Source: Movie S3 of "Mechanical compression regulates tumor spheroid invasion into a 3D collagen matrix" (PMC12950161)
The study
The authors embed spheroids of human breast cells, either malignant MDA-MB-231 or non-tumorigenic MCF10A, in a 3.5 mg/ml type I collagen gel inside a shallow well. They use a modified Transwell insert carrying a weight to apply a constant compression, and compare compressed spheroids with uncompressed controls.

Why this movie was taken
It is the uncompressed control for MDA-MB-231, labelled "Control - MDA-MB-231" in the frames (one sentence of the supplement legend says "under compression", but its heading and the frame label say no compression). The spheroid mixes EGFP-expressing and unlabelled MDA-MB-231 cells at 1:20, so that single cells can be followed; green is the labelled cells only, and unlabelled cells are not fluorescent. Single panel, epifluorescence, 20X objective, focused on the middle plane of the spheroid. One image every 10 min for 16 h; the printed clock is hours:minutes. Time 0 is the start of imaging, about 2 h after the collagen set. No scale bar is visible.

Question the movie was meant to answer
How, if at all, do individual cells move within an MDA-MB-231 spheroid when no load is applied?

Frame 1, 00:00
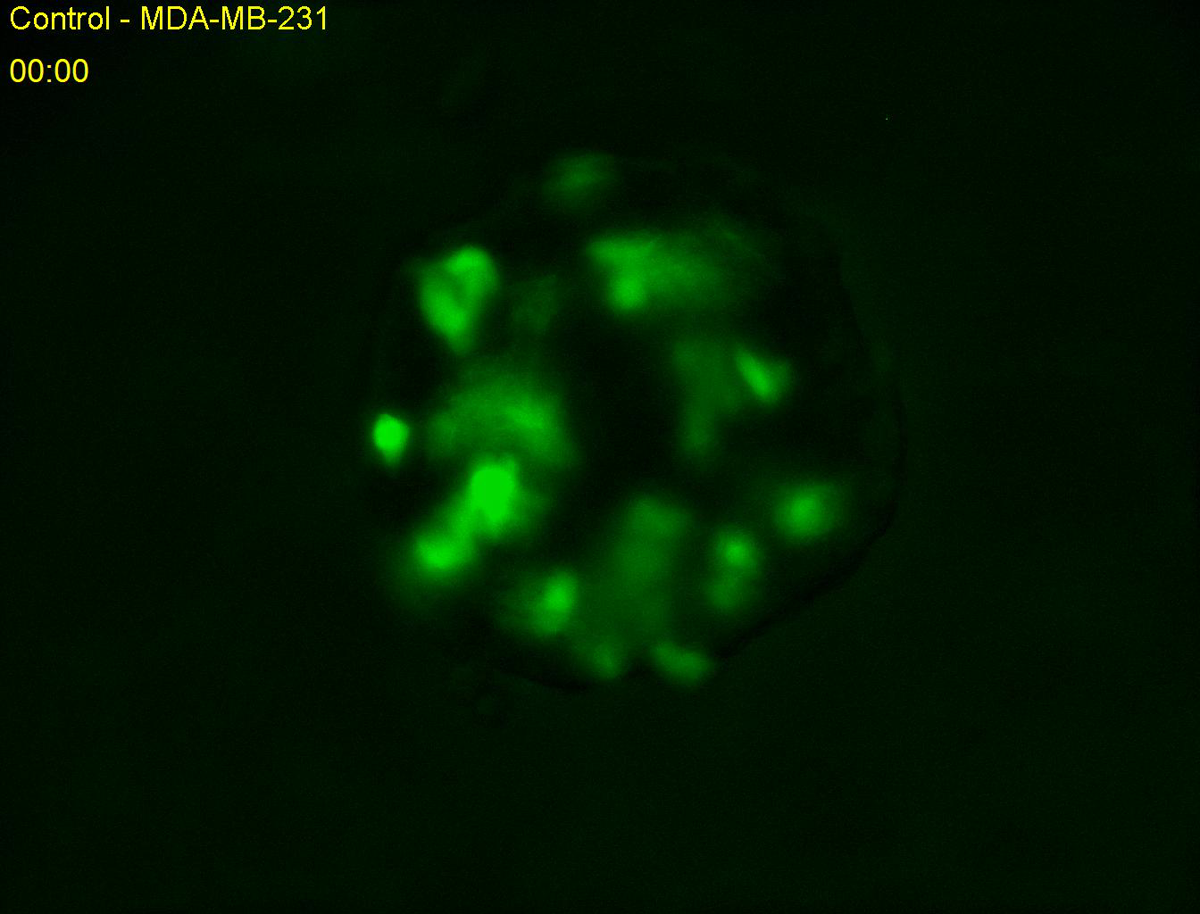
This is a ball of MDA-MB-231 cells, a mesenchymal-like breast cancer line, held in type I collagen with no load applied. These cells are known from other work to make little or no E-cadherin, so their contacts are weak and probably let neighbours slide past one another. Actin-driven protrusion, myosin contraction and integrin grip on matrix power their movement, and in collagen they often migrate outward from the spheroid, squeezing through pores or cutting fibres with proteases. Here the cells have had about two hours in the set gel. The movie asks how much they move inside the mass by themselves, the baseline against which compression is judged.

At this point the spheroid is still a compact, rounded body with a fairly smooth border, and no labelled cell has clearly entered the collagen. EGFP-expressing cells are scattered from margin to interior, some singly and some in touching groups, among unlabelled neighbours that fill the dark space between. One cell at the margin is small and rounded, while others are elongated or wedge-shaped, so shapes already differ; the diffuse patches are probably cells above or below the focal plane. A single frame cannot show whether any of them is moving.

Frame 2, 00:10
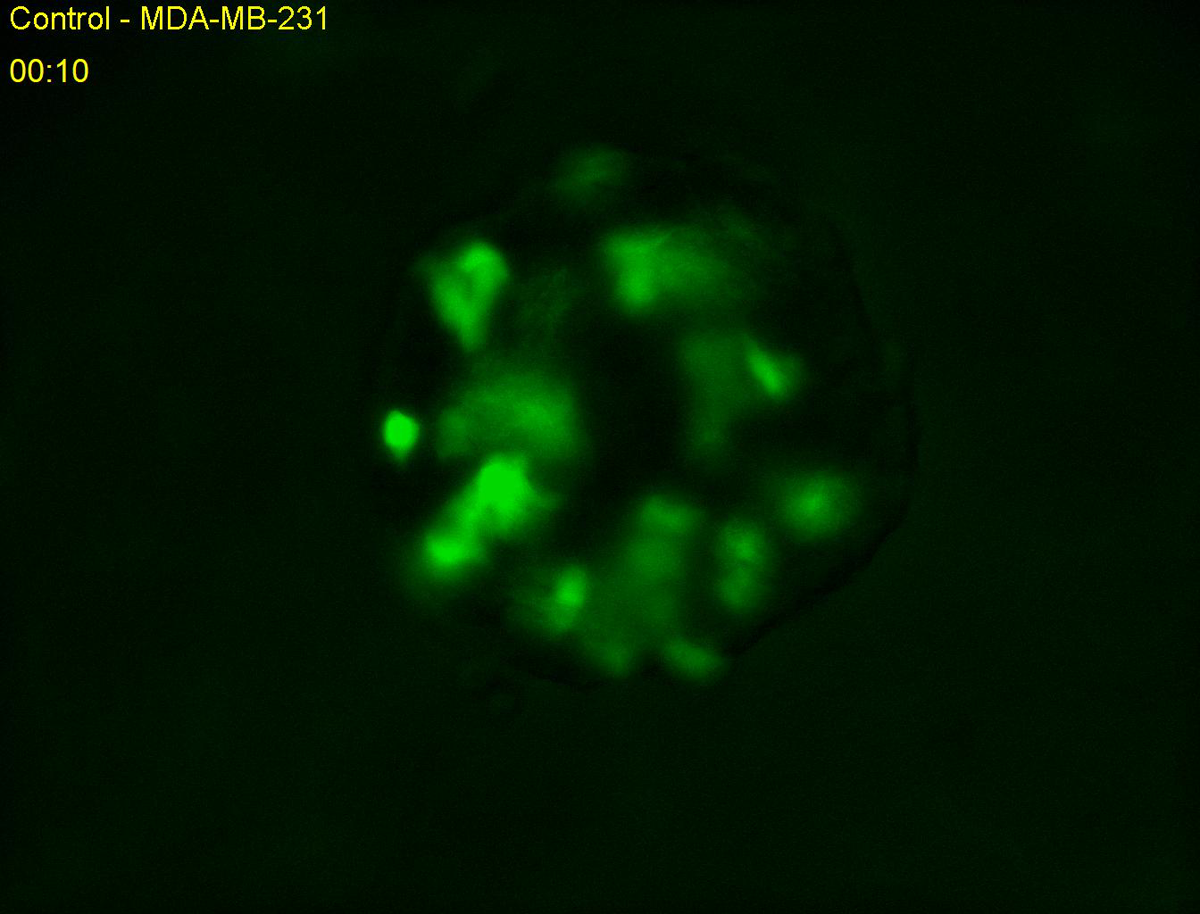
The cells have hardly rearranged in ten minutes: almost every labelled cell keeps its neighbours and its distance from the margin. The whole spheroid moved slightly, but its border and the faint material just outside shifted with it, so this is stage or gel drift and not migration.

Once that shared shift is set aside, what remains is small changes of cell shape. The wedge-shaped cell near the margin has drawn into a sharper triangle, and the two touching bodies on the opposite side have become more alike in brightness. Shape changes on this scale would fit actin protrusion and myosin contraction working against neighbours before a cell actually changes place, though slight changes in focus could produce part of them. The small rounded marginal cell stays compact and in place, and no labelled cell has entered the collagen. Ten minutes is probably too short for crowded cells to move a full body length, so this says little yet about their motility.

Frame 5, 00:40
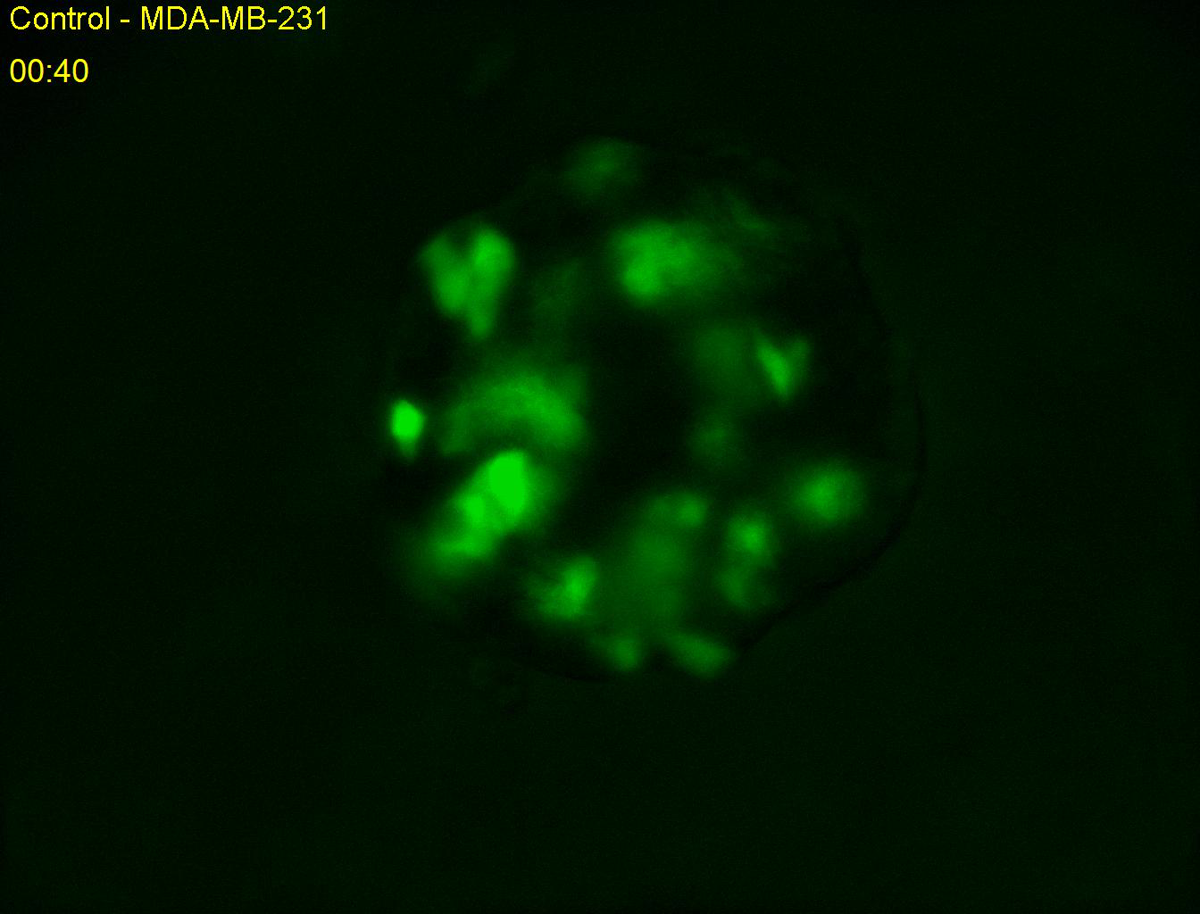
The labelled cells are now clearly remodelling their shapes, but they are not yet trading places. Near the margin, the wedge-shaped cell progressively opens into two lobes with a cleft facing the collagen; it could be one cell extending two processes, or two overlapping cells separating. Across the spheroid, a small cell goes from a single streak to a V with two arms. In the bright touching pair, the outer body dims and blurs while the inner one stays bright and lengthens, probably because the outer one is tilting or slipping out of the focal plane.

These changes build over successive frames and differ from cell to cell, so a focus shift alone is a poor explanation. Actin-driven protrusion and myosin contraction probably let the cells probe gaps between loosely attached neighbours. Once the continuing common drift is discounted, the small marginal cell holds its place, and no labelled cell has invaded the gel.

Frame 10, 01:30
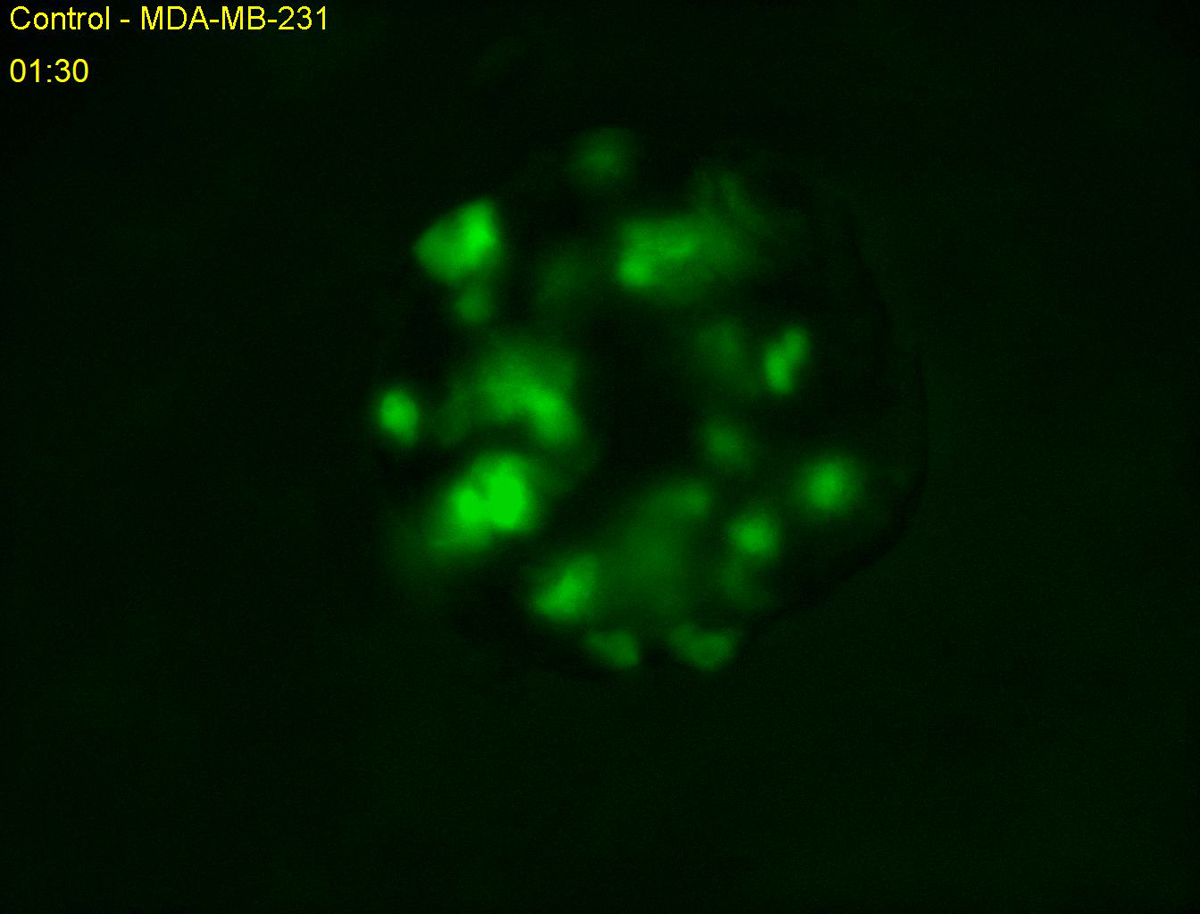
The MDA-MB-231 cells are starting to shift their bodies as well as change shape, though each by only a fraction of a cell length. The two-lobed cell near the margin moves toward the border beyond the shared drift; its cleft narrows, and its inward-pointing tail follows and thins until only a faint neck joins it to the body. This fits a cell advancing its front while myosin contraction pulls in a rear still held by neighbours, but the tail could instead be a second, overlapping cell separating.

The small marginal cell, until now almost static, puts out a short bud along the border by about 01:10, then takes it back in. It ends larger and dimmer without changing place, so it has probably tilted or slipped partly out of focus. The bright touching pair shortens into two bodies side by side, suggesting they slide along their contact, and the V-shaped cell's arms draw together.

Cells elsewhere mostly keep their places, so motility is uneven, and no labelled cell has invaded the collagen.

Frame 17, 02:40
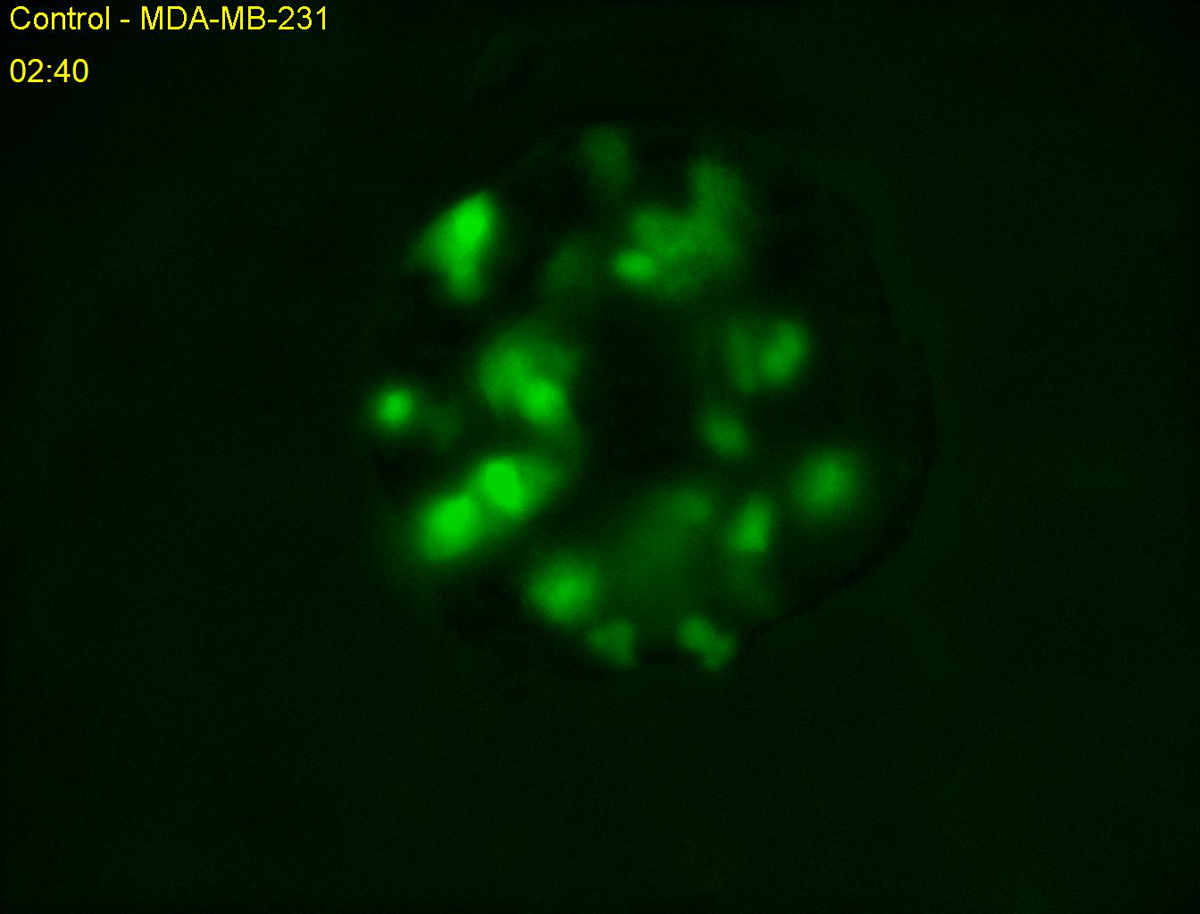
The MDA-MB-231 cells now move relative to touching neighbours, most clearly in the bright pair. Until about 02:00 its bodies overlap; by 02:20 they lie in line, and by 02:40 a narrow dark seam separates them, with the outer one nearer the margin and bright again. That recovery supports the earlier idea that this body had left the focal plane, so the cells are probably sliding around each other in three dimensions, as weak contacts would allow. Two bodies were present from the start, so this is not evidence of division.

The whole mass has also grown slightly: relative to the gel, its border has advanced by about 4% of the radius since the start, more on the side opposite the bright pair. Surface cells are probably adhering to and spreading against the collagen, though slight settling of the spheroid could add to this.

The formerly two-lobed marginal cell reverses its apparent separation: its inward tail, nearly detached until 02:00, broadly rejoins a narrowing body by 02:40. This favours late rear retraction, although an overlapping second cell remains possible. Across the spheroid, the former V-shaped cell broadens as a dimmer neighbour closes the gap beside it. The small marginal cell briefly lengthens, then rounds up. No labelled cell has invaded the collagen.

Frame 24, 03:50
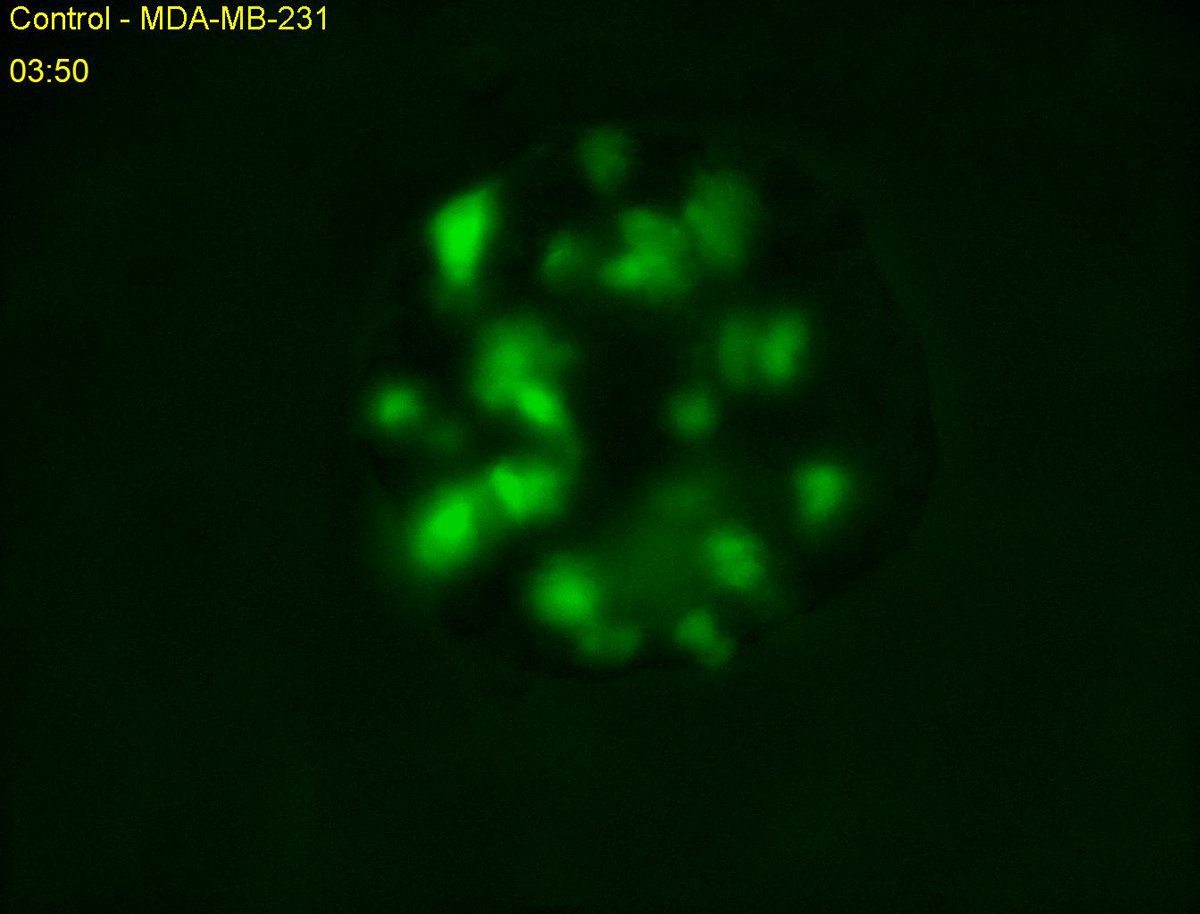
Single MDA-MB-231 cells now travel about a body width through the mass, each on its own course. The clearest is a small interior cell bordering the dark, presumably unlabelled, core: it moves progressively toward the centre, stretching until about 03:20 and then rounding up. A cell nearer the margin shifts mainly sideways and slightly outward, while the fainter material beside it joins its outline, either its own process or an overlapping neighbour. Nearby cells and the spheroid border stay put, so this is neither drift nor shared flow. Actin-driven protrusion and myosin contraction probably carry them between loosely attached neighbours.

In the bright pair, the inner body turns angular and moves inward while the outer one holds its place, continuing their separation. A large labelled cluster also resolves into two bodies, by sliding apart or a change in depth. The wedge-shaped marginal cell's tail fades, consistent with rear retraction, though it may have left focus. Still, no labelled cell has invaded the collagen.

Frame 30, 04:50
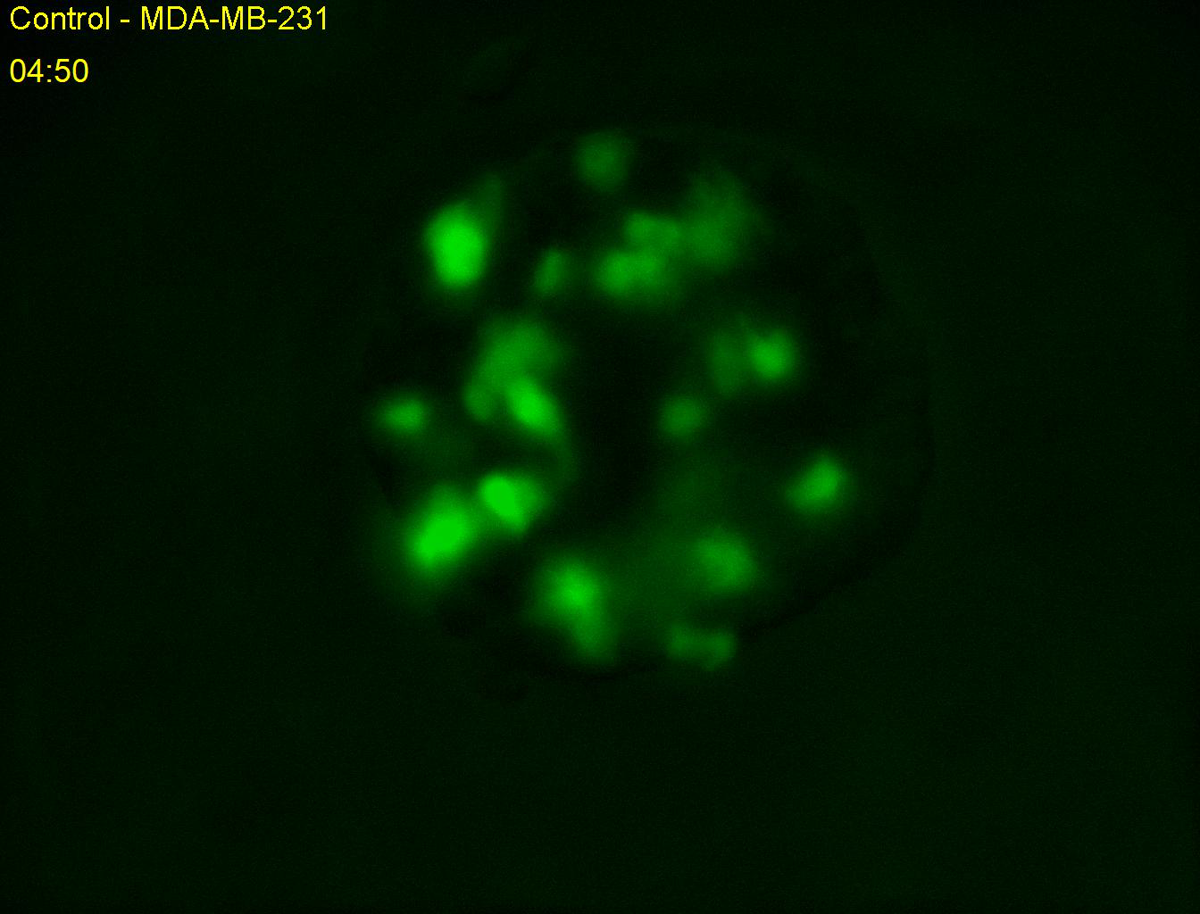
The MDA-MB-231 cells move intermittently and reverse course, so an hour of activity yields little net travel. The small cell at the core's edge, which had been heading inward, nearly stalls: it stretches obliquely by about 04:30–04:40, then rounds up. In the bright pair, the inner body swings back toward its partner, undoing some of their separation.

The wedge-shaped marginal cell becomes a compact oval while its border-facing tip fades to a faint process. Its body has drawn slightly inward, so the earlier outward advance was not sustained; failed protrusion followed by myosin-driven retraction is a likely cause, though the tip may have tilted out of focus. The small marginal cell, by contrast, leaves the border by about a third of its width.

Of two labelled cells lying against the border, one spreads into two lobes along it rather than through it. The other loses its own outline from about 04:10 as a brighter inner neighbour lengthens toward the collagen and covers it, so this one elongated body probably contains two overlapping cells. A cell across the spheroid swings its long axis in place.

A spindle-shaped cell beside the core borders a faint curved strand that persists throughout, perhaps its long process. No labelled cell has entered the collagen.

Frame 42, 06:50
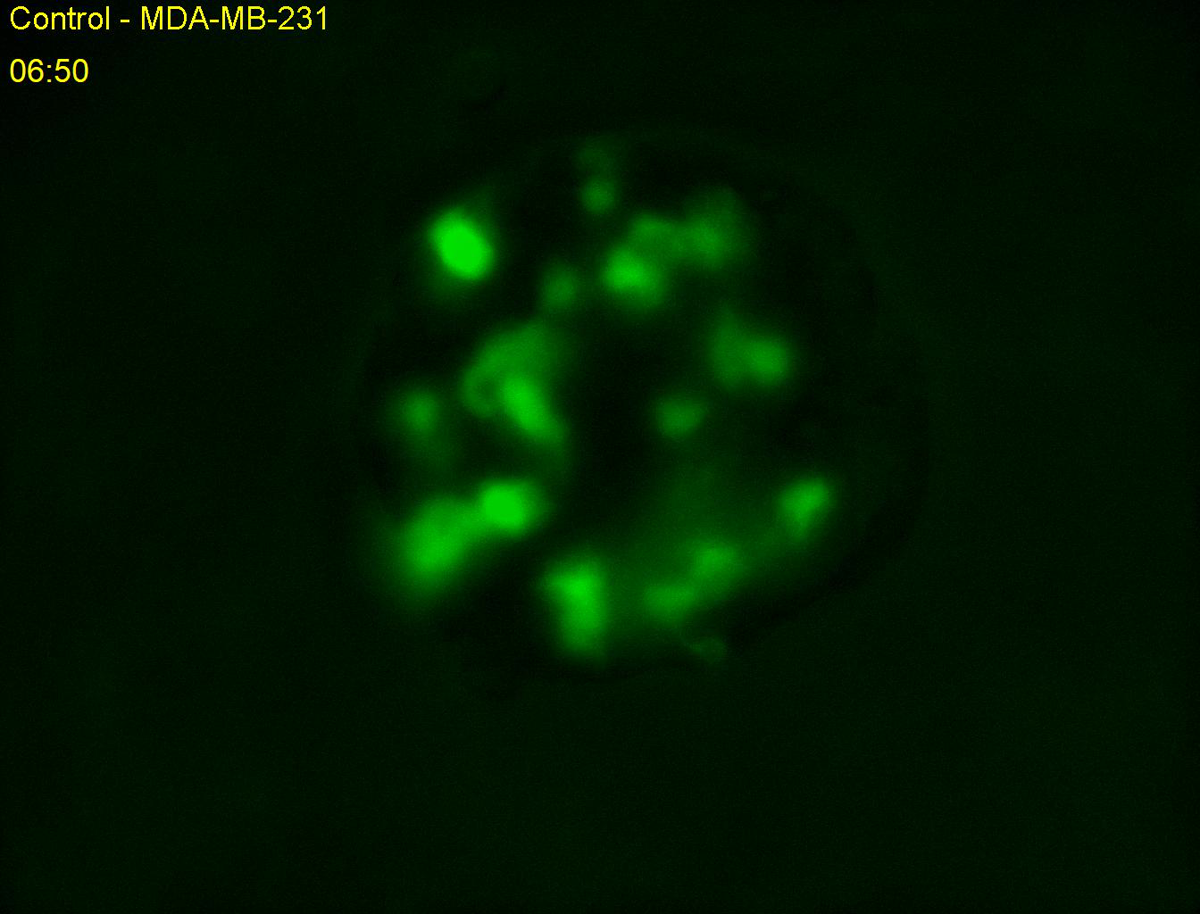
MDA-MB-231 cells at the margin are now moving into the spheroid rather than out into the collagen. The clearest is the cell that had spread into two lobes along the border. It first reaches inward, staying stretched until about 06:10. By 06:30 most of its EGFP signal lies deeper, and by 06:50 the body sits beside an interior neighbour, with only a thin, curved remnant at the border. Slow extension followed by quick transfer suggests that the cell body, probably limited by its nucleus, squeezed through a tight gap while its rear stayed attached. A change in depth may exaggerate the jump.

The small marginal cell moves inward more smoothly and stays rounded: by 06:50 it lies about a body width deeper than at 04:00, and dimmer, so it may also be changing depth.

Across the spheroid, another marginal cell lengthens inward and pinches into two spots by about 05:50; the inner one then brightens while the outer fades. This fits the same kind of transfer better than division into equal daughters.

The cell beside the core hardly travels, and the bright pair closes its seam again, so motility remains uneven and reversible. No labelled cell has entered the gel.

